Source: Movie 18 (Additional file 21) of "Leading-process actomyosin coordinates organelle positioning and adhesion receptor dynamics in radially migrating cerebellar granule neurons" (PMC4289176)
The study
The authors culture cerebellar granule neurons from postnatal day 7 mice with a few glia, label organelles with fluorescent proteins, and film them by spinning-disk confocal microscopy. They ask what part myosin II and F-actin play in organelle positioning, using blebbistatin and jasplakinolide in other movies.

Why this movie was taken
It is the untreated control for recordings of the primary cilium in non-migrating neurons. Arl13b-Venus (green) labels the primary cilium; H2B-mCherry (red) labels the nucleus. In these experiments, 5-minute recordings were made at 15 s intervals and repeated every 10 minutes for an hour. The caption describes two panels (left t = 0, right t = 60 min), but this file shows one panel, so which of the two recordings it is, is uncertain. The printed clock (h:min:s) runs from about 5 s to 4 min 51 s over 20 frames, about 15 s apart. Scale bar 10 µm.

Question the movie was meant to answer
In an untreated, non-migrating neuron, does the primary cilium change position over about 5 minutes, and if so how much and in what way?

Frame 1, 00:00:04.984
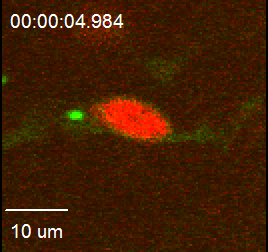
This cerebellar granule neuron is bipolar, with an elongated nucleus filling most of its soma and a thin process leaving each end. H2B-mCherry marks the chromatin, about 12 µm long, while Arl13b-Venus concentrates in the membrane of the primary cilium. The fainter Arl13b signal along the processes is probably overexpressed protein outside the cilium, and it usefully outlines the cell.

The cilium grows from the mother centriole, so its base should mark the centrosome, where many of the neuron's microtubules are organised. In migrating granule neurons, the centrosome and nucleus shift position relative to each other as the cell advances, with microtubule motors and actomyosin thought to supply the forces. This untreated control asks how much the cilium moves when the soma is not travelling, the baseline for judging drugs that alter myosin II or actin.

At the start, the cilium lies on one side of the nucleus, at the base of one process, about 3–4 µm from the nuclear edge. It appears as a compact spot roughly 2–3 µm long, so it is either short or partly pointing along the optical axis. That placement resembles the pre-nuclear arrangement of a migrating cell, but one frame cannot show direction, motion or whether the cilium is anchored.

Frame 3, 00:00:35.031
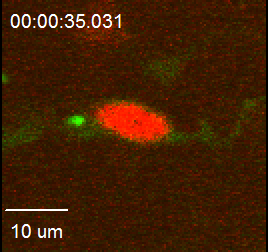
The cilium shifts sideways by just under 1 µm in 30 s, with slightly more of the movement in the second 15 s, and the nucleus moves with it. The end of the nucleus facing the cilium swings the same way while the far end barely moves, so the nucleus pivots a few degrees toward the line of the processes. Nearby Arl13b-positive structures outside this cell stay almost in place, which argues against stage drift.

The gap between cilium and nucleus changes little, and the cilium moves across the process rather than along it. This is not the forward advance into the process described in migrating granule neurons. The centrosome and nucleus are probably carried together, either because the soma is flexing or because perinuclear microtubules link them; the frames cannot separate these. The opposite process also changes contour, consistent with a pliable, active cell, though focus could contribute.

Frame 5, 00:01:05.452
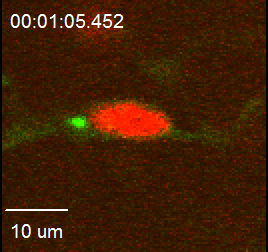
The cilium and nucleus now move toward each other, closing the gap between their edges from about 2 µm to about 1 µm. Most of this happens in the first 15 s, when the cilium slips roughly 0.5 µm back toward the nucleus while the facing nuclear end extends a similar distance toward it. The cilium then drifts slightly outward again as the nuclear tip advances, so the gap roughly holds.

These opposing movements weaken the earlier idea that the two are simply carried together: any link between centrosome and nucleus has some slack. The far nuclear end stays put while the nucleus continues levelling toward the processes, so it is turning and perhaps lengthening, not translocating. Microtubule motors or actomyosin probably supply small, unbalanced forces, although rotation out of the focal plane could exaggerate the apparent lengthening. The cilium so far wobbles within its domain beside the nucleus, without sustained travel into the process.

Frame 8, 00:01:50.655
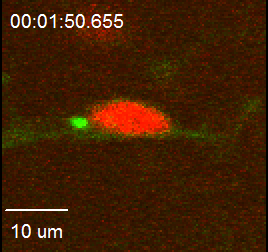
The cilium jitters beside the nucleus without travelling. Over about 30 s it slips roughly 0.5 µm toward the nucleus and the nucleus edges toward it, so their margins almost touch. Within the next 15 s both back away, leaving the cilium within about 0.2 µm of where it started and the gap still under 1 µm. Each step is small, so only the lack of net displacement is secure.

The nucleus has stopped turning: its long axis wavers by only about two degrees and ends as it began, while the whole nucleus shifts sideways by about 0.3 µm. The earlier turn therefore looks like a single reorientation that has held so far. Arl13b outlines the whole soma, and its rim along one flank of the nucleus sharpens here, probably plasma membrane or thin cytoplasm pulled straighter beside it, although a small focus change could also do this.

Such reversals suit a centrosome held near the nucleus by a compliant cytoskeleton, with opposing forces roughly balanced; whether microtubules or actomyosin dominates cannot be told here.

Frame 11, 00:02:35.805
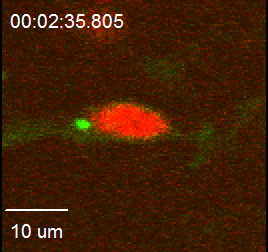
The cilium stays beside the nucleus, stepping about 0.4 µm toward it in the first 15 s, backing off slightly, then closing again. The nucleus shifts sideways by about 0.5 µm, most clearly in the last step, and the cilium follows by roughly half as much. The nucleus neither turns nor advances along the cell, and the Arl13b-positive rim on that flank bows outward with it, so the soma surface yields as the nucleus moves. This partial following supports a compliant link between centrosome and nucleus. The cilium's spot also looks briefly longer, then more compact, more likely from tilt or focus than true shortening.

The larger change is in the opposite process. About 5–6 µm from the nucleus, its thin Arl13b-positive outline first gives way to a small patch, which by the end is a faint band several micrometres long lying across the process. This is probably a membrane protrusion or spreading, perhaps actin-driven, though a neighbouring structure entering focus could look similar. If it belongs to this neuron, its periphery is remodelling while its cilium barely moves.

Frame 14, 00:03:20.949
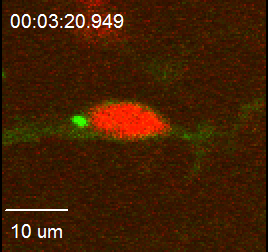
The cilium reverses and moves away from the nucleus, but the nucleus follows. Over 45 s it shifts about 0.7 µm in total, partly outward and partly sideways, away from the line of its process. It moves by small steps of 0.2–0.4 µm, cancelling part of the earlier approach rather than starting steady travel. The nuclear end facing it catches up mainly in the middle step, narrowing the gap before it partly reopens. The nucleus's far end barely shifts overall; the nucleus tilts by about two degrees and lengthens slightly in the middle step, but the tilt is gone by the end. That brief wobble is too small to count as renewed turning, and the lag again fits a compliant centrosome–nucleus link.

In the opposite process, the Arl13b-positive band sharpens into a slender branch whose tip extends roughly 1.5 µm in 30 s, then fades and changes angle as a thin connection back to the soma reappears. That continuity makes a protrusion from this neuron more likely, probably actin-driven, although focus may contribute to the fading.

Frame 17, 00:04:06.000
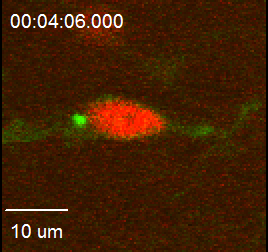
The nucleus first shortens, then steps toward a cilium that holds its place. The cilium moves no more than about 0.2–0.3 µm and ends almost where it began. Over 30 s the nuclear edge facing it draws back by roughly 0.5 µm and the nucleus shortens by about 0.8 µm, its flank bulging early on. In the last 15 s both nuclear ends shift the same way, so the whole nucleus advances about 0.5 µm toward the cilium and the gap closes again. Neighbouring structures and the process beyond do not move with it, so this is nuclear movement inside the cell, although tilt or defocus may exaggerate the shape change, especially as H2B-mCherry looks patchier at the end. Dynein-type pulling along perinuclear microtubules or actomyosin squeezing from behind could drive it. The cilium's failure to follow again suggests a slack centrosome–nucleus link, and perhaps separate anchoring of the centrosome.

In the opposite process, the side branch does not simply retract. It thins and dims, yet by 3:51 a faint curved filament reaches about 11 µm from the shaft, roughly 4 µm farther than 15 s before, and its tip is still visible at 4:06. Arl13b meanwhile gathers into a compact swelling along the shaft. The branch has probably drawn out as a thin filament while membrane or cytoplasm collects in the shaft, but so large a step could also be an existing filament entering focus.

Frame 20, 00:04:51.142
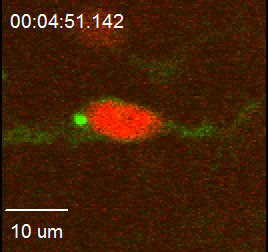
The nucleus keeps creeping toward the cilium, which ends the recording still held in place. Over these 45 s the cilium's centre wanders only about 0.2 µm and returns almost to its starting point. Its spot goes from oblong to rounder, probably because the cilium tilts toward the optical axis, though a small focus change could do the same.

The nuclear centre moves about 0.4 µm toward the cilium in shrinking steps, with about 0.2 µm of sideways settling. The end facing the cilium gains nearly 0.5 µm, so the margins now touch, while the far end draws in by roughly 0.6 µm by the second step, then partly re-extends. The nucleus thus closes on a stationary cilium, which supports a loose centrosome–nucleus link and fits separate anchoring of the centrosome. In the opposite process, the thin side filament drops out of view, and the Arl13b swelling spreads into a bent band reaching back toward the soma, probably as membrane or cytoplasm redistributes.

Across the movie, the cilium makes small, reversing steps that took it at most about 1.8 µm from its start, without sustained travel into the process. That suggests balanced cytoskeletal forces, but an untreated cell cannot show whether myosin II or microtubules supply them.

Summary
In this neuron, the cilium probably reports the position of the centrosome, which cytoskeletal forces hold loosely beside the nucleus. In the first minute, the cilium moves about 1 µm across the base of its process while the nucleus turns roughly 12 degrees toward the line of the processes; the nucleus then keeps that orientation to within a few degrees. By 2:36 the cilium has moved closer to the nucleus, about 1.8 µm from its starting point. It then backs away by about 0.7 µm by 3:21 and barely moves afterwards.

The nucleus itself shifts. Its centre ends about 1.7 µm closer to the cilium's side, and both of its ends shift that way, while neighbouring structures and the process beyond stay put. About half of this comes early, with partial reversal, and about 0.9 µm comes in the last minute. The distance from the cilium's centre to the nuclear edge falls from about 3–4 µm to about 1 µm. Tilt and focus make these values approximate. In the opposite process, an Arl13b-positive branch appears around 2:36, lengthens, thins into a faint filament reaching about 11 µm from the shaft by 3:51, and is out of view by the end.

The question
Yes, the cilium changes position, but only modestly. It moves in small steps, averaging about 0.3 µm and mostly under 0.5 µm per 15 s, with reversals, so a path of about 5 µm leaves it only about 1 µm from where it began (0:05 versus 4:51), partly sideways and partly toward the nucleus. Its greatest distance from the start is about 1.8 µm, at 2:36. The cilium never travels steadily into the process, unlike the migrating neuron in a companion movie, whose cilium runs many micrometres ahead of its nucleus.

The movie answers the question clearly for this cell over five minutes, but only partly in general. It shows one neuron in apparently one plane, cannot identify the forces, and cannot show whether the position holds for an hour. In the companion jasplakinolide movie, the cilium steps by a similar 0.3 µm before the drug and about 0.13 µm after it, so steps of this size look typical of undrugged cells, though that too is one cell.

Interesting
1. The nucleus approaches the cilium, covering about 0.9 µm from 3:51 to 4:51 while the cilium moves no more than about 0.25 µm. That pace, about 0.015 µm/s, is close to the roughly 0.01 µm/s average reported for nuclei and centrosomes of cultured granule neurons (PMC5331215), so a cell classed as non-migrating may still make a short nuclear advance, or be starting to migrate. I am fairly sure of the shift, not of its meaning. Longer three-dimensional tracking, with dynein or myosin II inhibited, would test its cause.

2. The nucleus turns once, in the first minute, then changes shape without lasting compaction: it lengthens by about 1 µm by 1:50, and is back near its starting length by the end. In granule cells, kinesin-1 is reported to rotate the nucleus, and loss of Nesprin-2 reduces rotation and loosens nucleus–centrosome coupling (PMC11310688), so perinuclear microtubule motors are one candidate here; actomyosin squeezing is another. I am fairly sure of the turning, less so of the shape change. Z-stacks with a nuclear-envelope marker, plus disruption of nucleus–cytoskeleton (LINC) linkers, would separate deformation from tilt.

3. The process opposite the cilium appears to form a side branch that thins into a long filament and is lost from view within about two minutes, suggesting active membrane remodelling in a neuron that is not migrating. The filament's apparent 4 µm gain in 15 s is fast for growth, so part of it may be an existing filament coming into focus. My confidence is low to moderate, since focus or a neighbouring cell could mimic it. A membrane marker with an F-actin probe, imaged in z-stacks, would test this.

